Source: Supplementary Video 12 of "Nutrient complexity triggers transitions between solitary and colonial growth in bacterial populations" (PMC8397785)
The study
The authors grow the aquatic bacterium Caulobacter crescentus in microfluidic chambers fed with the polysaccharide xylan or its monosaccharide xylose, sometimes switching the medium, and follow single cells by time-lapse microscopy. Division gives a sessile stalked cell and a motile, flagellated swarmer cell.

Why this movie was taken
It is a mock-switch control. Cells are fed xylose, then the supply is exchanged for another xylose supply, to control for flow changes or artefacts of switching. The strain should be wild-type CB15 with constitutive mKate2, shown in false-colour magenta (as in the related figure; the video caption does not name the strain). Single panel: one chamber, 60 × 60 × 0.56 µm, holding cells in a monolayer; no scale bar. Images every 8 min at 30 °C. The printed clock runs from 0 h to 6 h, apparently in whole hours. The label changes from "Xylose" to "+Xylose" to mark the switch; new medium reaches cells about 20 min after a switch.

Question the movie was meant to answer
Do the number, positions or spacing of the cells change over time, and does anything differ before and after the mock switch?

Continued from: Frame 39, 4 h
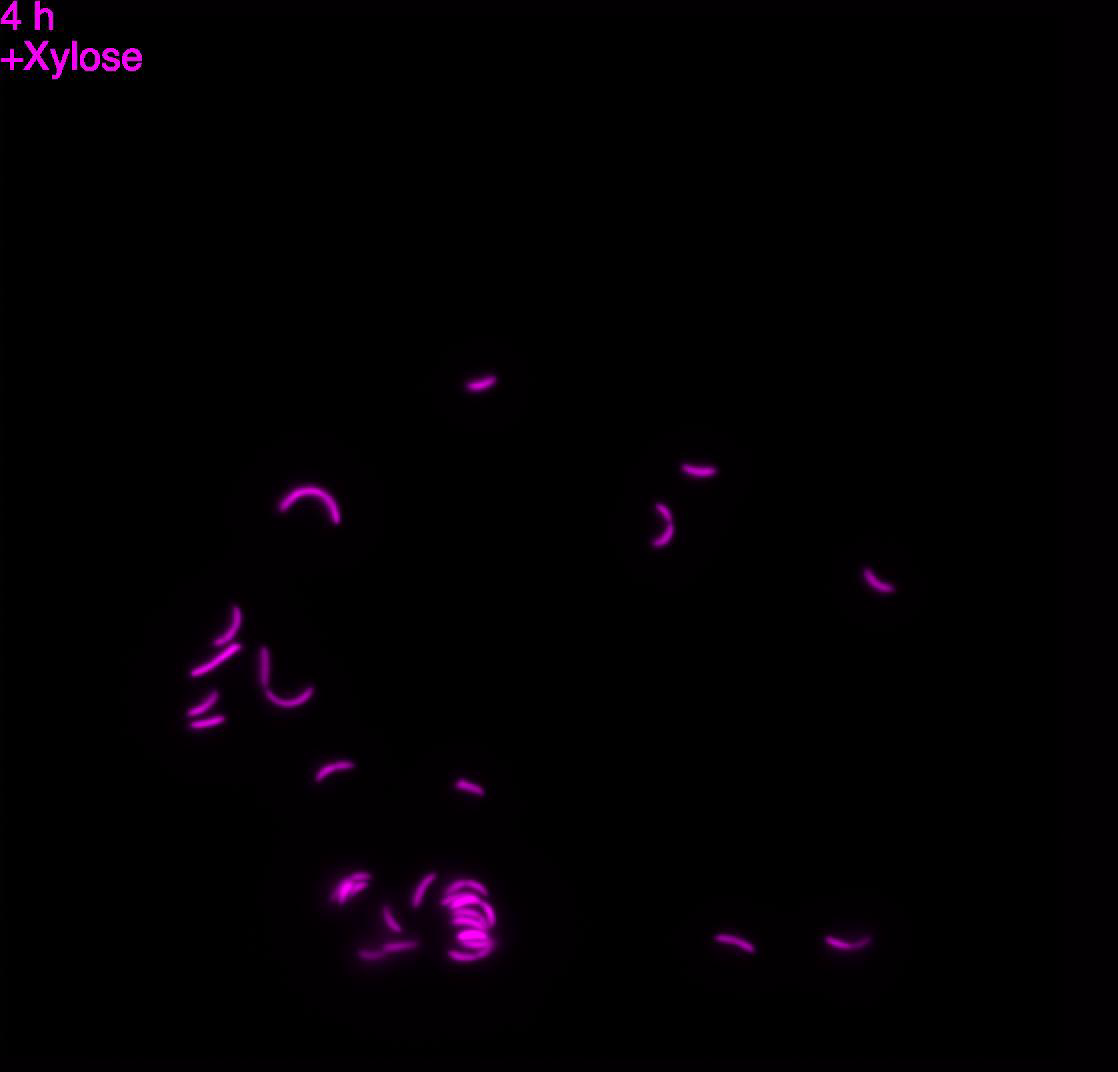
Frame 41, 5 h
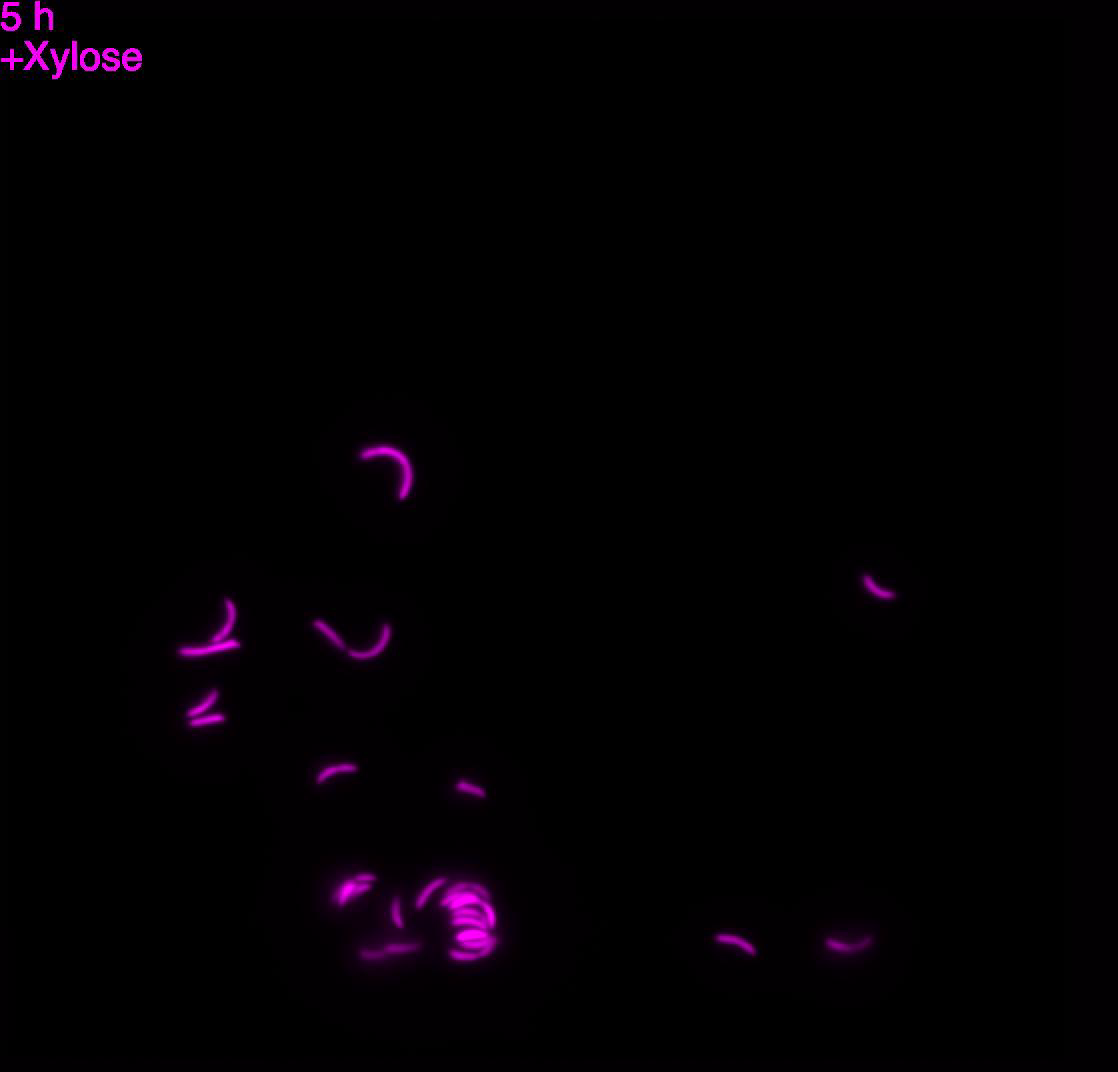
The chamber loses nearly all the loose cells scattered in the last interval, while the attached residents stay, so the local count falls by about three to four. The short cell and the constricted crescent in open space vanish first. A short cell then sits against the far isolated cell, possibly the same one moved about 10 µm, but it is gone 8 min later, along with the lone upper cell. Retention seems to depend on a firm hold more than on proximity to others.

The J-shaped cell stays put for the first 8 min, then shifts about 4 to 5 µm and turns. I had called it probably attached; that no longer holds. Its arm and base travel together while their angle opens at a narrow junction, favouring late division. The long curved cell shifts similarly in the same step, suggesting a shared push, probably flow, although the switch cannot be shown to cause it.

The straight cell pivots around one end and lengthens slightly, consistent with a polar holdfast and continued growth on xylose. The stack and short pair barely move.

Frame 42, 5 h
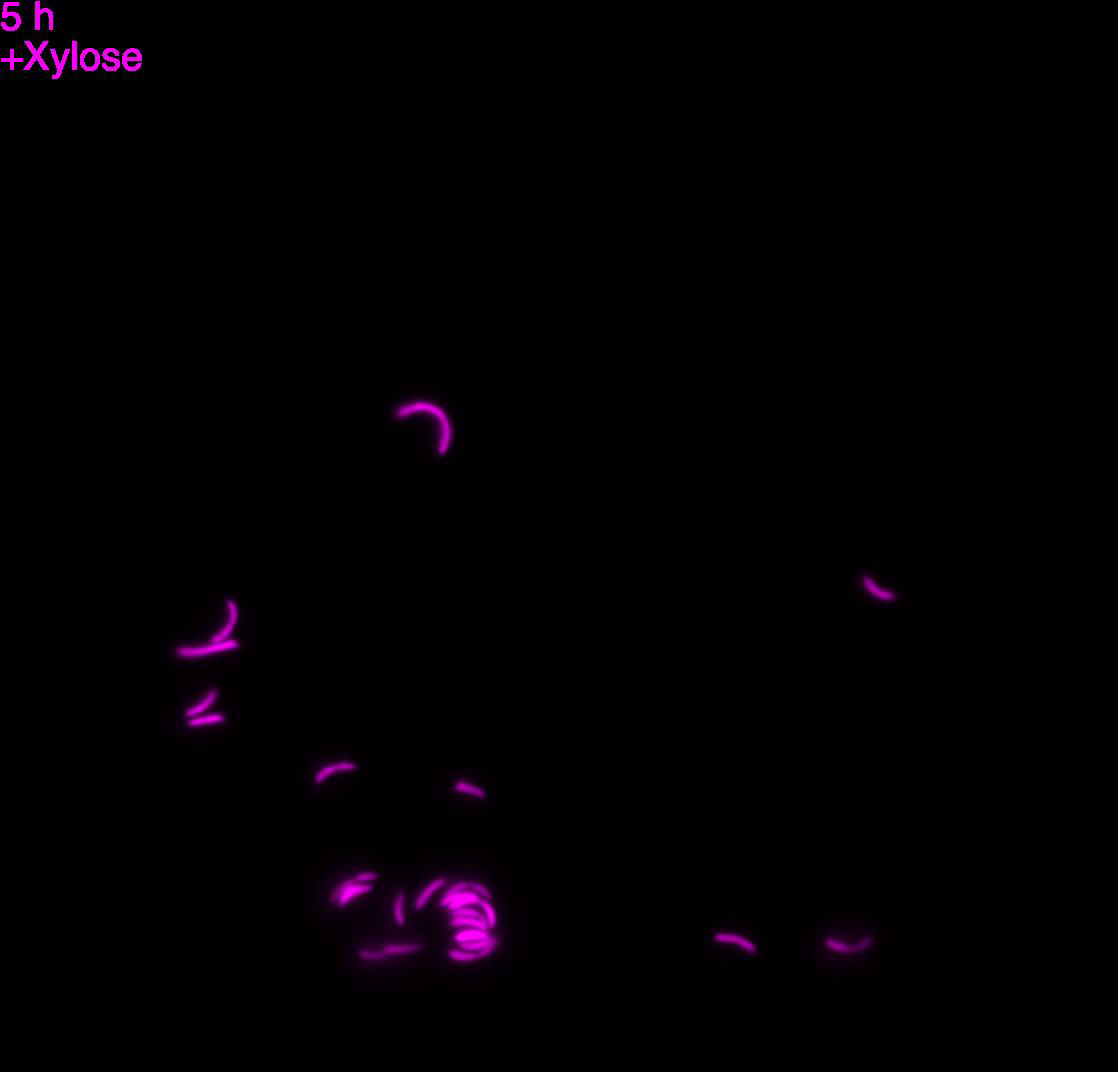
The population loses another loosely held cell while the anchored residents stay put, leaving the long curved cell as the one clearly loose body in open space. The J-shaped body disappears whole within this step, arm and base together. In most earlier divisions one daughter stayed behind, as expected of a stalked cell held by its holdfast. Here neither half was held firmly, so the pair probably drifted or swam out, either still joined or just after separating. Its loss cannot show whether division finished, so my late-division reading stays unconfirmed.

The long curved cell moves a further 3 to 4 µm away from the groups with almost no turn or change in shape. Such a smooth glide suits passive drift of an unattached cell, although slow swimming is possible.

The straight cell and its curved neighbour, the short pair, the stack and the distant cells barely move, and no new daughter is clear. Any push is therefore too weak to dislodge held cells. Loose cells were also lost before the switch, so this does not by itself implicate the new medium.

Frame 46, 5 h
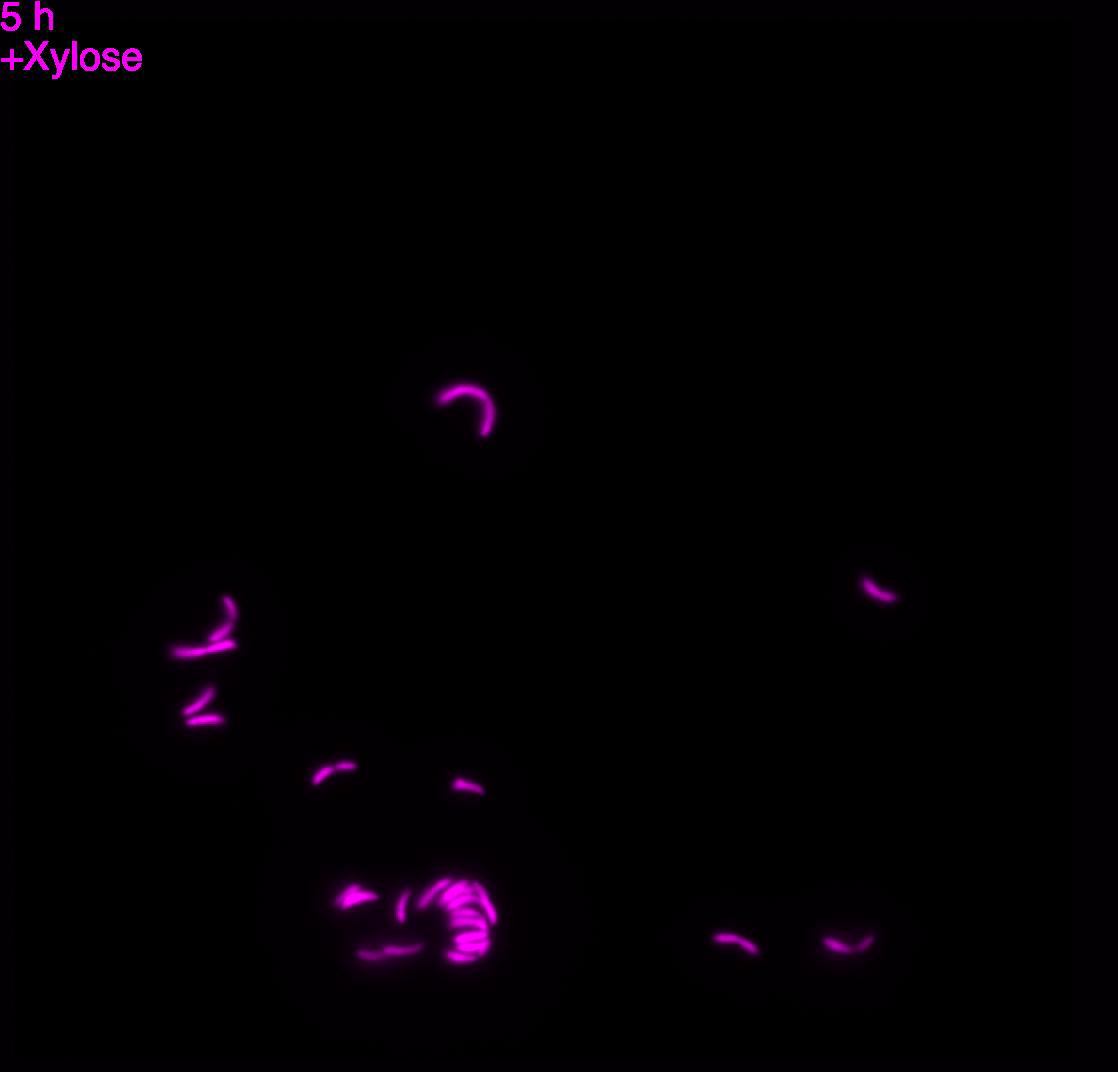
Several attached residents are now progressing through division together while no cell clearly leaves, so the count stays nearly flat after the recent losses. The straight cell, its curved neighbour and the lone arched cell each lengthen slightly, then narrow near the middle. In the latter two the mKate2 signal nearly breaks, suggesting cytoplasm almost partitioned, probably by FtsZ-driven constriction. The cell at the far lower edge pinches off-centre, leaving a longer and a shorter part, as expected of unequal stalked and swarmer daughters. Growth and division thus continue after the exchanged xylose should have arrived, but not briskly: the far isolated cell and the short cell above the stack barely lengthen.

The long curved cell turns and shifts during the first 16 min, then stays put with no visible waist. This stop-and-start motion weakens my smooth-drift reading; it may have lodged or attached, or any push may have eased. In the stack, the upper and flanking cells splay apart late, while a small fan cell folds onto its neighbours. Overlap there hides any new daughters, but these groups remain together.

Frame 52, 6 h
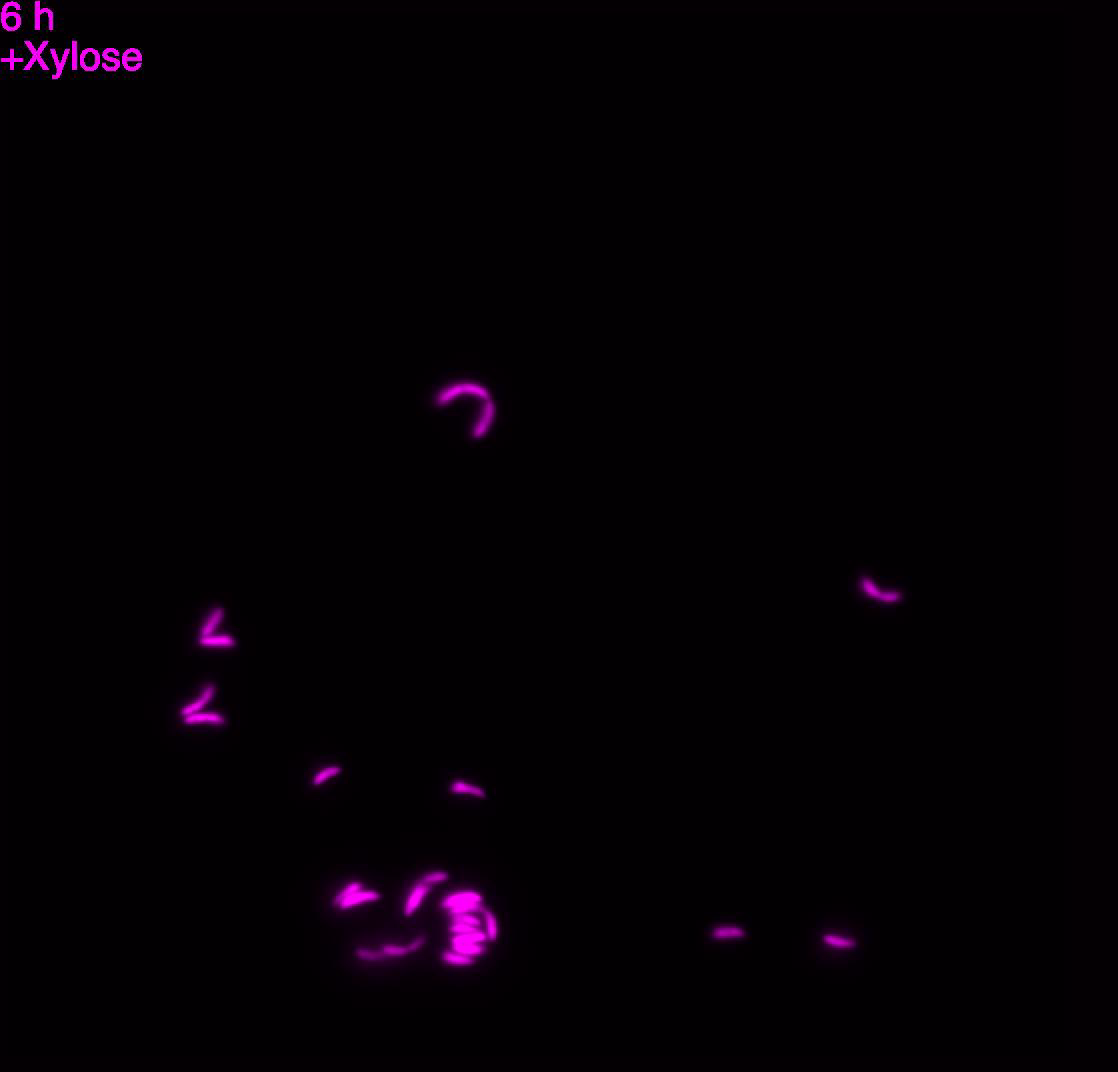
The attached cells finish the divisions begun last interval and shed their daughters, so the local count falls even though growth continues. The curved neighbour, the arched cell, the pinched cell at the far lower edge, the straight cell and finally the other lower-edge cell each lose one half, leaving one short cell near its old place. The pinched cell keeps its longer part, as expected if the larger stalked daughter stays and the swarmer leaves. Release spread over about 25 to 30 min fits separate cell cycles better than one flow jolt.

A short, dim cell appears in open space as the first half disappears, turns and shifts by about 2 µm, then leaves. It is probably a paused swarmer, but its parent is untraceable.

The stack's upper and flanking cells rearrange abruptly at the end, perhaps with losses hidden by overlap. The long curved cell finally shows a faint waist, supporting delayed division. Division and daughter loss have the same form as before the mock switch but come later: the arched and the pinched cell release these daughters about 200 min after their previous ones, against 112 and 128 min in the cycle before, and the other lower-edge cell takes about 150 min against 104 to 112.

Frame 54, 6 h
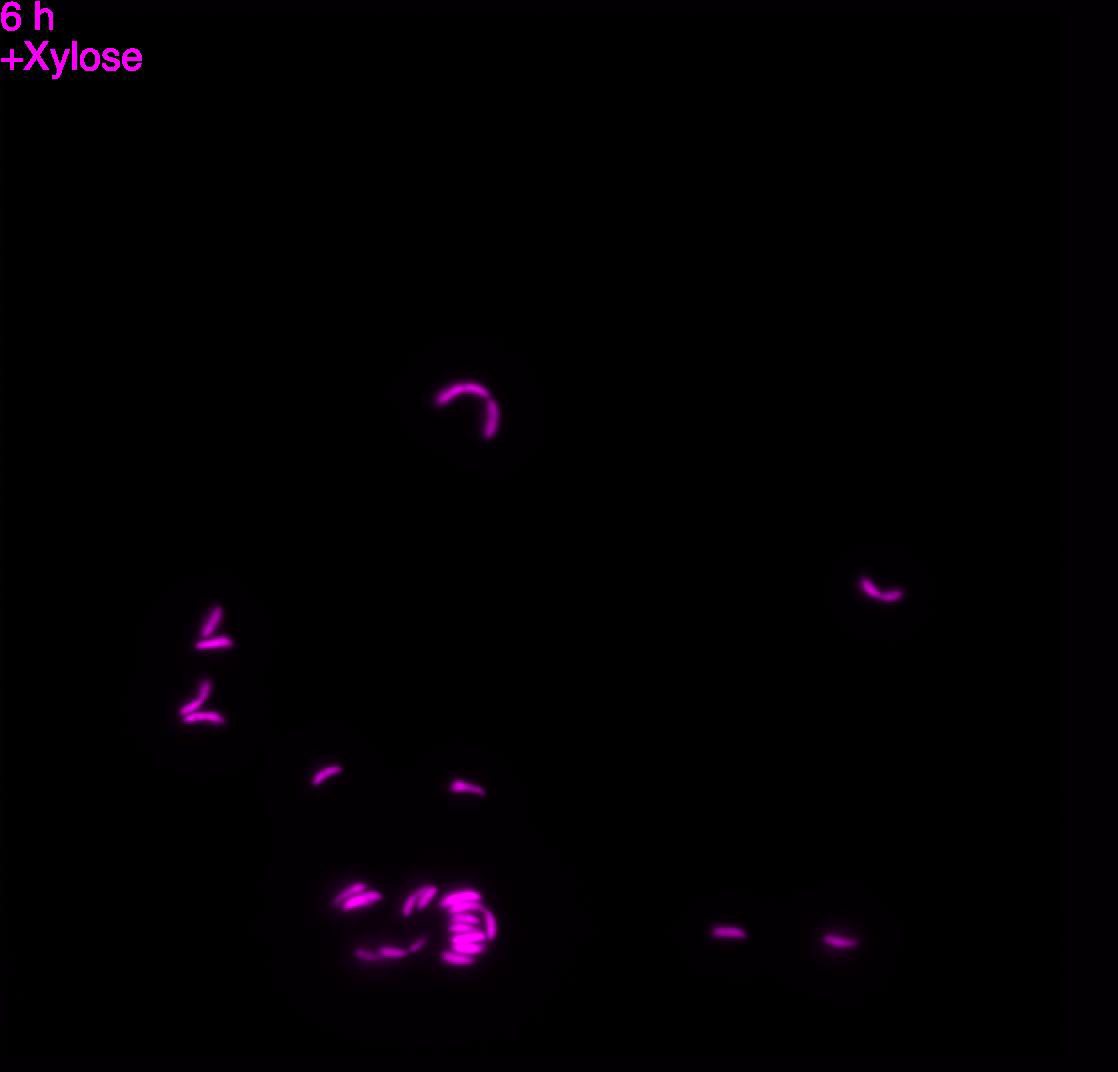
The residents are separating without a clear loss, so the local count stays flat over these 16 min and the shedding of the last interval pauses. The long curved cell advances furthest: its shorter arm swings outward at the waist while its longer arm stays put, and mKate2 thins at the joint. A hinge there suggests late constriction with the halves still linked, strengthening the delayed-division reading, and the unequal arms recall the J's off-centre divisions.

Beside the stack, two cells end to end fold side by side within the first 8 min, then stay. If sisters, they show how retained daughters can thicken a group, though retention here has often been brief. In the middle group, one end of the dim chain pinches away from its neighbour. The fan's overlapping cells part again, and one arm of the lower short pair now bends at mid-length, probably nearing division.

The chamber is no more crowded than at 0 h. Growth, division and release all go on after the mock switch, but growth looks slower: over roughly the last 90 min the far isolated cell has lengthened by only about a fifth and the cell above the stack by about a tenth, where both gained 70 to 80% in a similar time before the switch. Focus drift could blur these lengths, but neither cell has divided again in about two hours or more.

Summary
The population behaves as a set of resident mother cells that grow on imported xylose, divide and release most of their daughters, so the chamber never fills. At 0 h about 30 mKate2-filled *Caulobacter* cells occupy it, singly or in small groups. From 0 to 1 h elongation and division are offset by departing daughters. Around 2 h many divisions coincide and daughters briefly stay, raising the count to perhaps the upper 30s, before lone cells, probably swarmers, appear in open space and vanish within minutes. At 3 h residents lengthen again, and near 4 h they divide in close succession. Within about half an hour of the mock switch, the upper group loosens, and its unattached cells scatter and mostly disappear by 5 h. Held cells stay, divide again from 5 to 6 h after longer cycles, and shed daughters, leaving somewhat under 30. Staying probably depends on a polar holdfast, although neither stalks, holdfasts nor flagella are visible, and flow could also remove loose cells.

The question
The movie answers this partly. Cell number fluctuates without sustained increase: roughly 30 at 0 h, mid to upper 30s at 2 and 4 h, and slightly under 30 at 6 h, with overlap in the stack making these approximate. The stack, the short pair and several isolated residents keep nearly the same places throughout, whereas the upper group thins between 4 and 5 h, so spacing changes locally.

Two things do differ after the switch. First, the upper group's largest rearrangements of the whole movie begin 8 to 16 min after the label changes, and the area covered by cells then falls by about a quarter within an hour. A flow or pressure effect of the exchange fits this timing but is not shown. Second, growth slows: four lone residents followed over the whole movie released daughters every 104 to 128 min before the switch, but three then took about 150 to 200 min and the fourth had not divided again after more than 160 min. In the study's unswitched xylose chamber, residents also shed their daughters and stayed sparse, but their cycles shortened to roughly 70 to 110 min after 4 h and no group dispersed. In the xylan mock switch, the aggregates went on expanding. So the sparse, daughter-shedding state is usual on xylose, while the dispersal and slowing may belong to this chamber or its handling. One chamber, with some focus drift, cannot separate these.

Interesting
Isolated residents divide repeatedly in place, each time keeping one short cell. This suggests stalked cells making successive swarmers, and I am fairly sure of the pattern. The later lengthening of the cycle could reflect cooler or interrupted supply during the exchange, or chance in a few cells. Following many residents in switched and unswitched chambers side by side would test it.

Some cells grow into long rings, Us and Js and divide late or off-centre, with an end segment hinging at the joint before it leaves. Division may be delayed, perhaps through FtsZ placement or confinement under the low ceiling. I am confident of the shape but not the cause. FtsZ and membrane labels, compared across ceiling heights, would help.

The stack stays tightly packed for about seven hours while loose cells of the upper group leave. Holdfast adhesion, nested curved bodies or local trapping could retain its daughters. I am sure of its persistence, unsure of the mechanism. Comparing holdfast-deficient and straight, crescentin-deficient mutants under the same flow would separate these.

